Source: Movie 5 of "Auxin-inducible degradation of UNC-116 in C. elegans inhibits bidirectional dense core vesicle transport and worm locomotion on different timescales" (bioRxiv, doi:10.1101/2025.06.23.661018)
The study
The authors use auxin-inducible degradation in C. elegans to remove UNC-116, the worm's kinesin-1 motor subunit, at chosen developmental stages and in chosen tissues. They then examine transport of dense core vesicles in a neuron and worm locomotion.

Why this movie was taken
It is part of the crawling assays on day 1 adults, on agar plates without food. All worms carry degron-tagged UNC-116, unc-116(deg). Four panels: top row, sTIR1 (apparently the strain the text calls uTIR1, with TIR1 under the broadly active eft-3 promoter); bottom row, nTIR1 (TIR1 in neurons, rab-3 promoter). Left column, blue labels (-): no synthetic auxin (K-NAA). Right column, red labels (+): grown on K-NAA for 24 hours. The images are binary masks: worms are black on white, with no fluorescent marker. Clock in m:s, 00:00 to 00:29; 500 frames at about 16.6 per second. Blue scale bar 1 mm.

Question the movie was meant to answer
Does exposure to auxin for 24 hours change how these adults crawl, and how do the two TIR1 strains compare?

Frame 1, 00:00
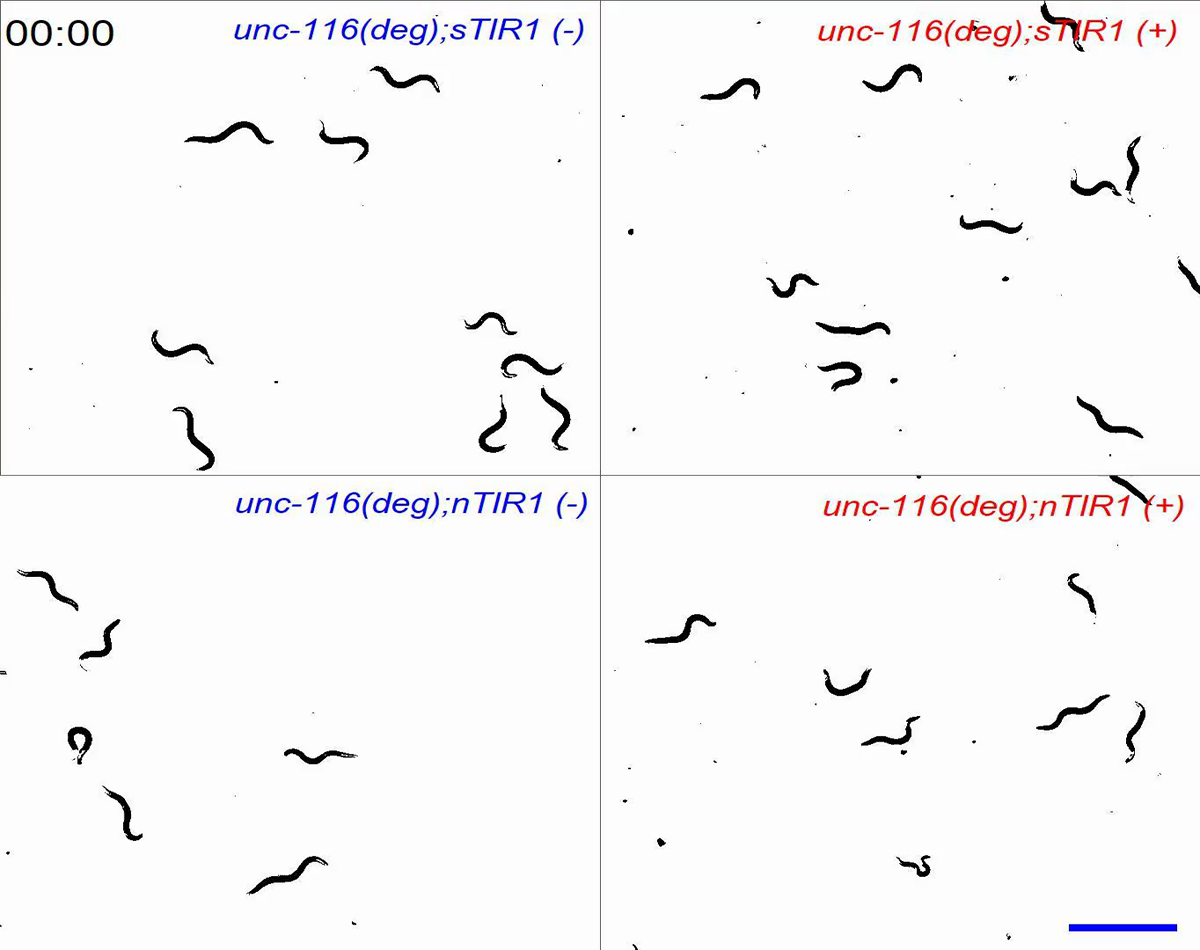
Each adult crawls by passing dorsoventral bends along its body. Cholinergic motor neurons contract muscle on one side while GABAergic neurons relax the opposite side, and the agar turns the travelling wave into thrust. Off food, worms normally roam, breaking forward runs with reversals and sharp omega turns.

This circuit depends on long neurites supplied from the cell body. Kinesin-1, with UNC-116 as its motor subunit, walks along microtubules carrying cargo, and it contributes to the delivery of dense core vesicles, which hold neuropeptides, and of other synaptic components. With K-NAA, TIR1 should mark degron-tagged UNC-116 for proteasomal destruction, broadly in sTIR1 worms and only in neurons in nTIR1 worms. Comparing the strains asks whether neuronal loss alone can explain any crawling defect in adults whose nervous system was built with the motor present.

The 24-hour exposure is already over, so any depletion precedes this frame. Worms in all four groups hold S-shaped bends, so treated animals can still form alternating body curves and are not uniformly limp or coiled. Tight curls occur with and without auxin: one untreated nTIR1 worm is looped, while a treated sTIR1 worm is hooked. Posture alone cannot show whether these waves are propagating; that needs the next frames.

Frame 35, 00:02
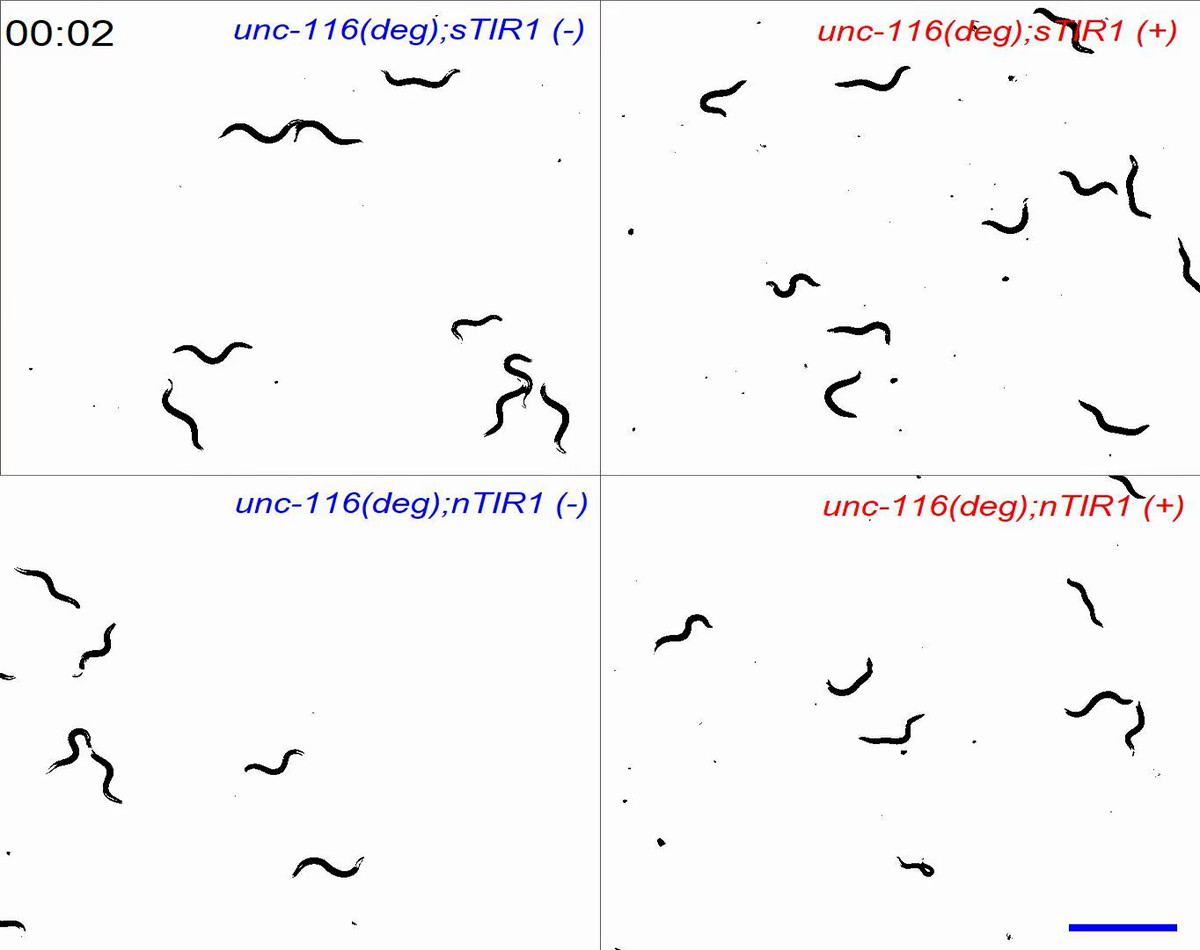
Untreated worms are turning body waves into travel, because bends passing along the body push against the agar while the animal slides forward. Over about two seconds most sTIR1 worms advance 0.15-0.3 mm; among nTIR1 worms, three run about 0.4 mm and three hardly move. Two untreated sTIR1 worms converge and touch, and the looped untreated nTIR1 worm opens out, as expected when a deep turn resolves back into crawling.

K-NAA-treated sTIR1 worms lag only slightly so far: five of them shift 0.17-0.24 mm while swinging or deepening a bend, although a small S-shaped worm does not change shape at all. Treated nTIR1 worms fall further behind. One advances about 0.26 mm until it meets its neighbour, but the rest stay within 0.1 mm with almost the same curves, and a small one winds its hooked end into a loop. Nearly frozen bends suggest slow wave generation or propagation rather than slipping, perhaps because neurons lacking UNC-116 supply their synapses poorly. Ordinary pausing could also contribute, since some untreated worms barely move, and two seconds cannot rank the strains.

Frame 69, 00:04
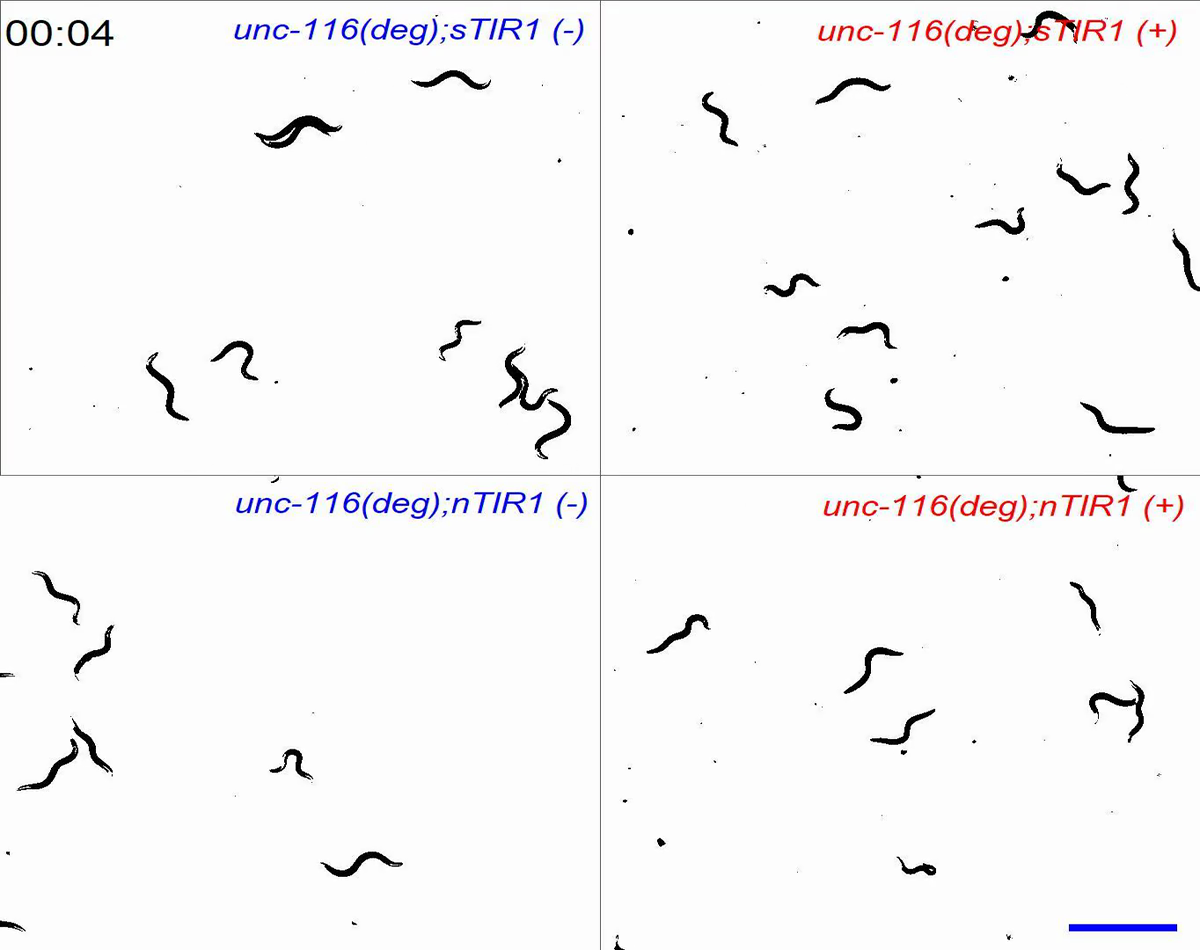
Untreated worms keep propagating waves that carry them forward. One sTIR1 worm's trough becomes a crest as it advances roughly 0.3 mm, and two siblings and one untreated nTIR1 worm cover 0.25-0.3 mm. The two touching sTIR1 worms slide alongside each other with nested bends, so contact does not stop them. Another untreated worm in each strain deepens a bend and gains less ground, probably steering or starting a turn, which is normal while roaming off food.

Treated worms show that bends can still change: two hooked or C-shaped sTIR1 worms become S-shaped, and another inverts its curves while travelling about 0.2 mm. Most of their siblings, however, shift less than 0.1 mm. One treated nTIR1 worm moves from a U into an S and travels about 0.24 mm, but the small looped worm, an S-shaped one and the one near the top edge stay almost unchanged. The motor circuit and muscles thus retain function after K-NAA; UNC-116 loss may make output weaker or intermittent, although behavioural state remains an alternative.

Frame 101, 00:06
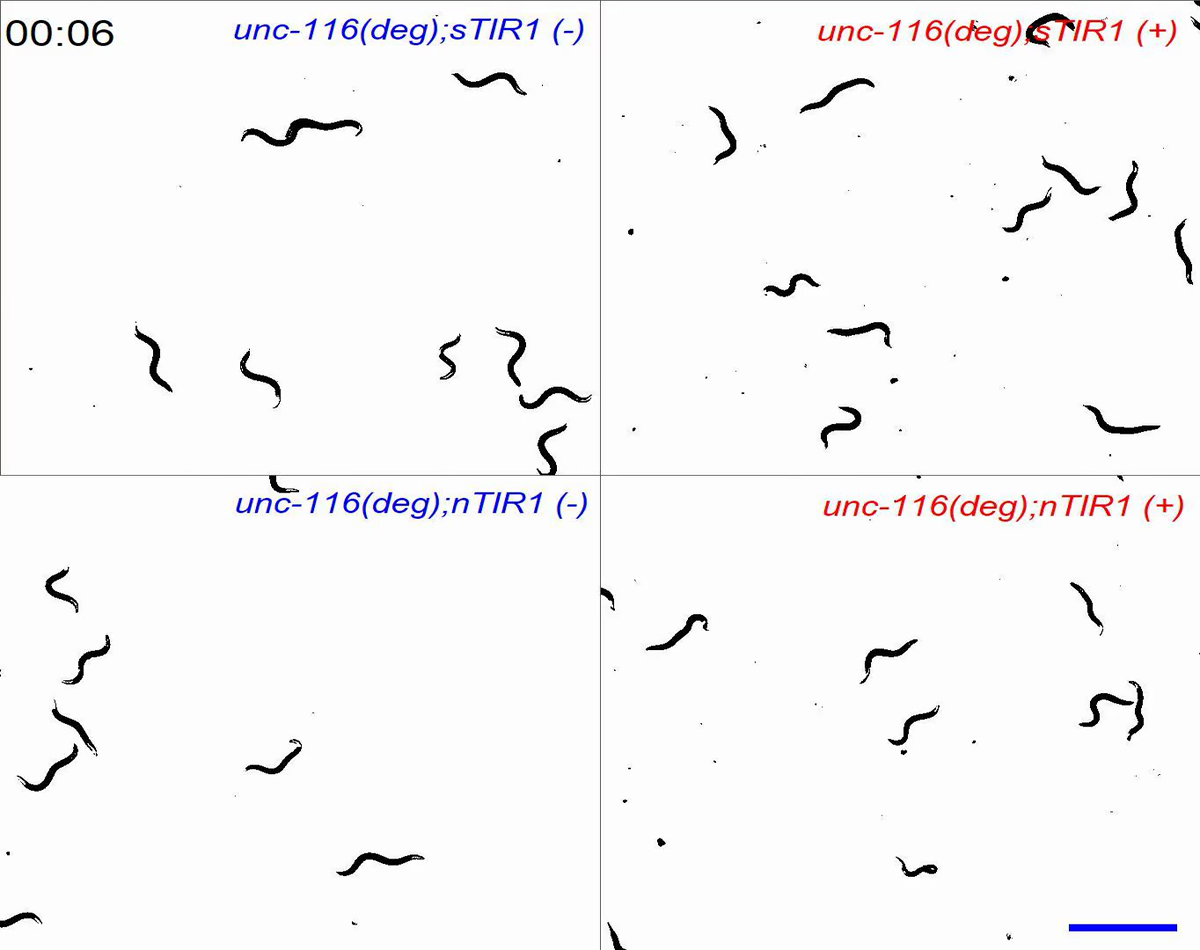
Treated worms still generate bends, but in several the wave fails to progress into travel. One treated sTIR1 worm holds the same small S, and in treated nTIR1 the small looped worm and two others barely change. Those postures imply that muscle tone is held while the alternation driving the wave is idle. A deliberate pause looks similar: in other work the neuron RIS stops worms with posture and tone kept while motor neuron oscillation falls silent (PMC6736843). Failure is not uniform: a hooked sTIR1 worm quickly opens into an S and shifts about 0.23 mm, and an nTIR1 worm moves roughly 0.15 mm. Intermittent drive would also fit poor synaptic or neuropeptide supply after UNC-116 loss, though that cause is a guess.

Untreated sTIR1 worms remain the clearest crawlers, several covering about 0.3 mm, and the nested pair now slides apart in opposite directions. Untreated nTIR1 worms are slower here: one sharply bent worm straightens, advances, then stalls, and most gain less than 0.2 mm. They still travel about twice as far on average as treated siblings (0.13 against 0.06 mm), although individuals overlap. Turning, pausing or some auxin-independent degradation, which TIR1 can cause in C. elegans (PMC7252403), could explain the slow ones.

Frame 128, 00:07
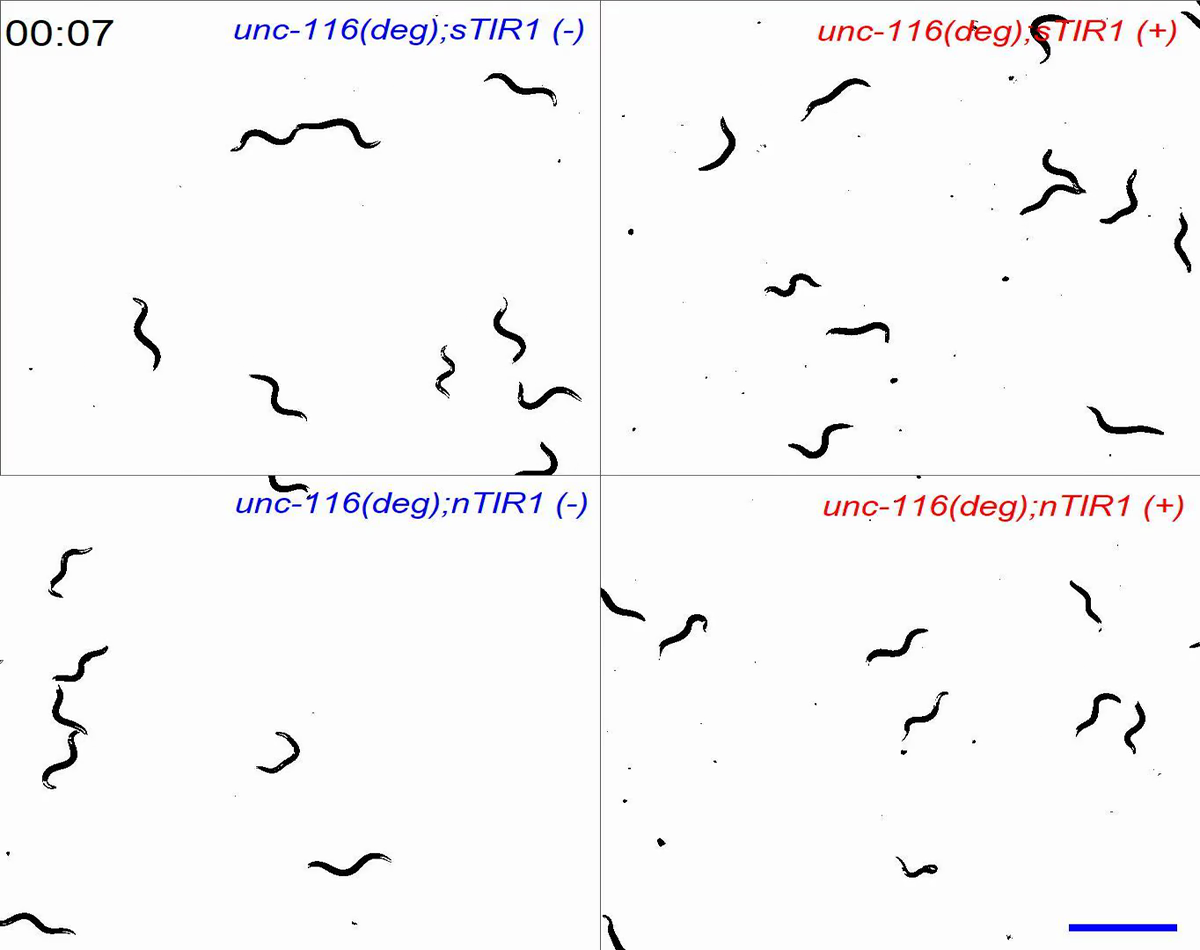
Untreated worms in both strains are carrying waves through to thrust. Most sTIR1 worms gain about 0.2-0.3 mm in under two seconds, while one only backs off slightly late on. Two untreated nTIR1 worms travel roughly 0.3 mm, one exchanging its crest for a trough, and a V-bent worm opens into an S. Another curls into a C, probably a turn. Turning and pausing can therefore account for some slow untreated nTIR1 worms, although some auxin-independent degradation is not excluded.

Treated worms remain split. A hooked sTIR1 worm opens and moves about 0.26 mm, and one nTIR1 worm glides similarly far into view. Most other treated sTIR1 worms shift 0.1 mm or less, and three keep their bends, as do the looped nTIR1 worm and one near the top; a few nTIR1 siblings advance 0.12-0.16 mm. Synaptic supply should change too slowly to switch a worm on within seconds, so these bursts probably reflect behavioural commands acting on motor output weakened by UNC-116 loss.

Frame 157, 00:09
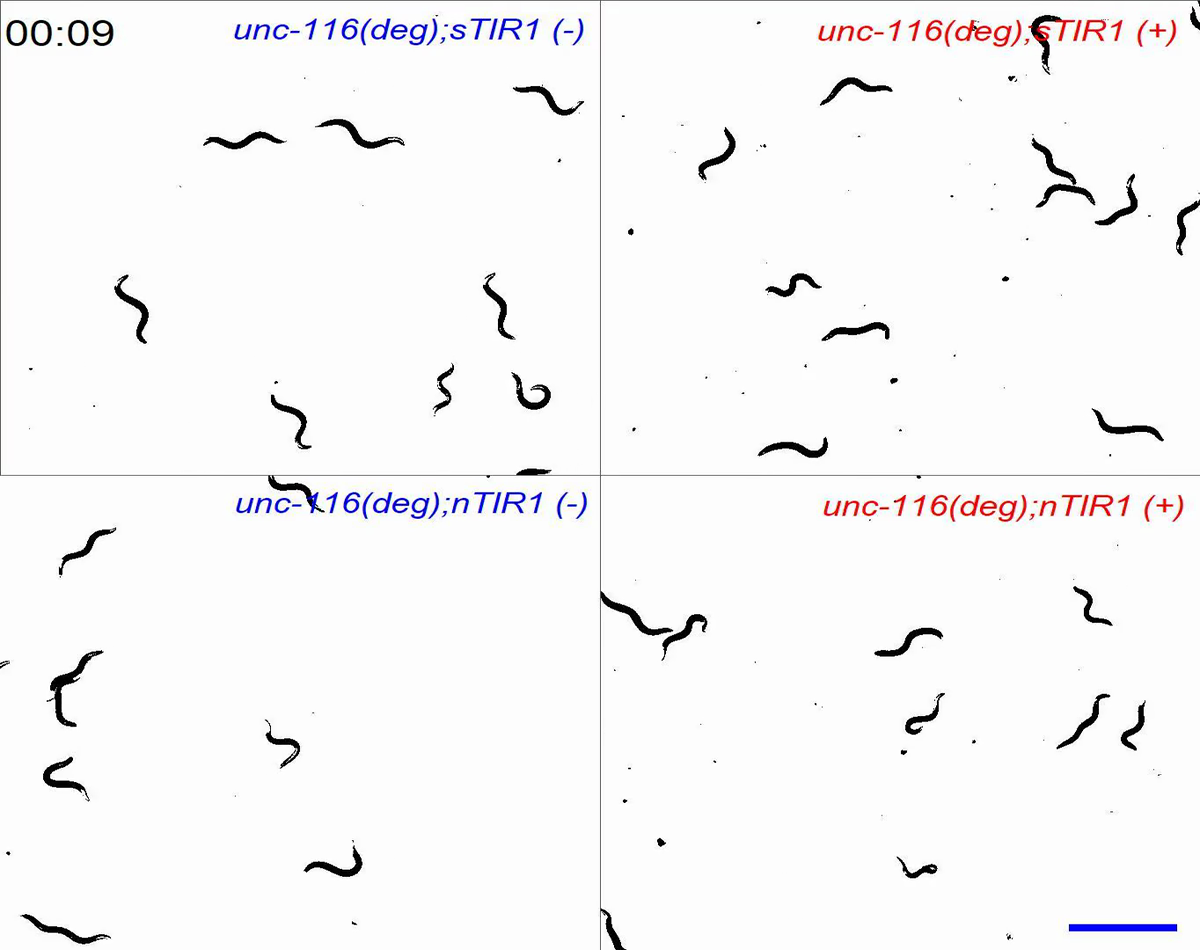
Untreated worms are now showing both halves of off-food roaming: sustained runs and deep turns. Most sTIR1 worms gain 0.15-0.27 mm, and the former pair separates fully. One rolls its leading or trailing end from an open V into a tight coil within about 1.5 s, probably an omega turn driven by strong contraction of one side. In untreated nTIR1, two worms travel about 0.3 mm while another hooks one end and gains little ground, so low displacement there partly reflects turning.

K-NAA-treated worms can bend without going far. A C-shaped sTIR1 worm hooks one end into a weak S almost in place, as if local alternation works but no full wave follows; two others still advance 0.2-0.23 mm. One nTIR1 worm glides into its barely moving neighbour, while the small looped worm keeps its loop. That loop has now been shut for about seven seconds, against a second or so for untreated curls so far. Such a long one-sided contraction could mean motor output that is slow to alternate after UNC-116 loss, though one undersized worm could be damaged for other reasons.

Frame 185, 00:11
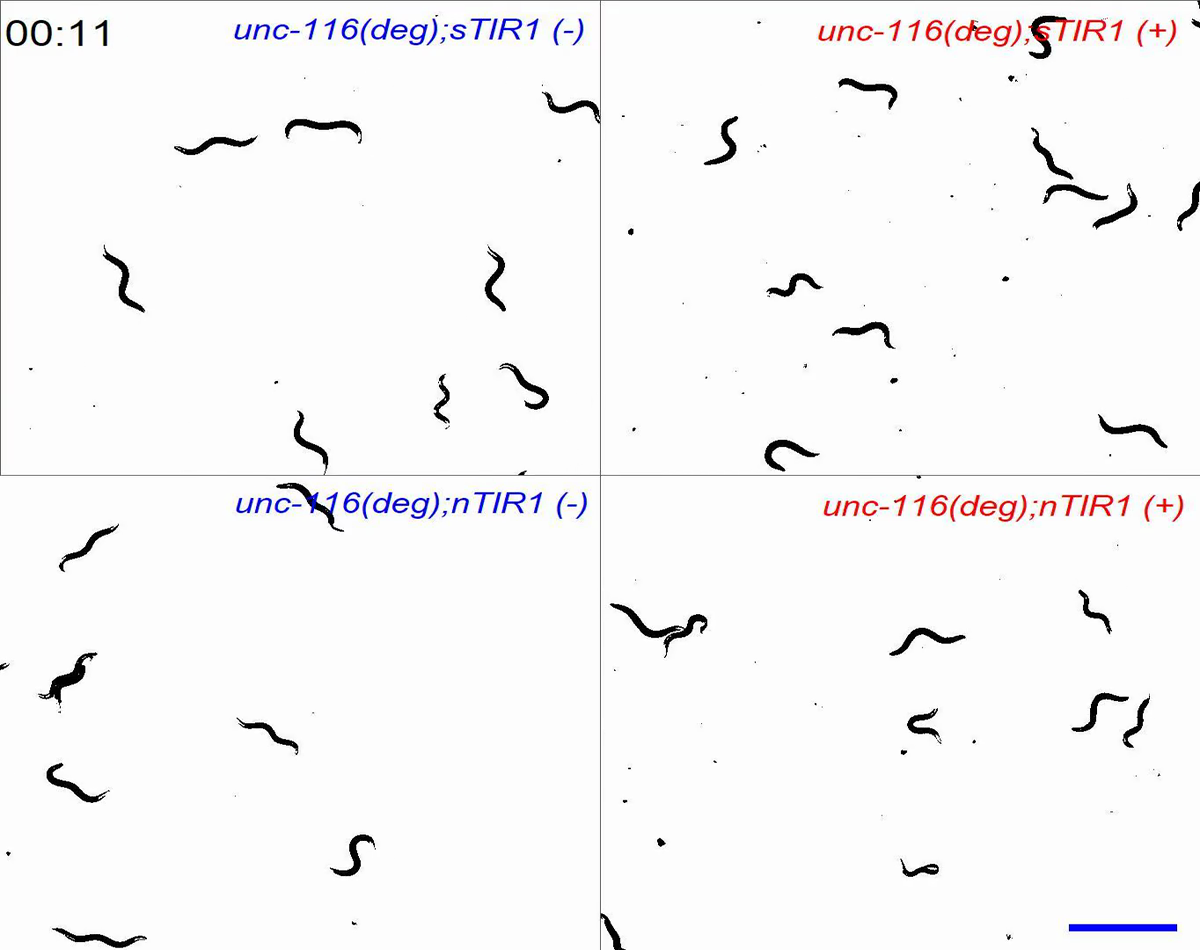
Untreated worms keep converting waves into travel: six of the sTIR1 animals cover about 0.23-0.37 mm. The coiled one closes into a loop, then opens into an S within about a second, so its tight contraction was a reversible manoeuvre. That fits an omega turn, but the silhouette does not show which end leads out, so a reversal is possible. In untreated nTIR1, hooked and V-bent worms unfold into S shapes and travel about 0.2 mm, one gains 0.3 mm, one barely moves, and two pile onto each other.

K-NAA-treated worms bend more than they travel. One sTIR1 worm deepens its C into an S and another curls from a shallow wave into a C, each shifting only about 0.12 mm, and the small S stays fixed; one sibling gains 0.16 mm. Two nTIR1 worms advance 0.16-0.18 mm, while another folds into a U. The small looped worm swings its free end slightly although its loop persists, so some muscle drive remains in the rest of the body. Weak coordination between body segments after UNC-116 loss could explain this, but that is a guess.

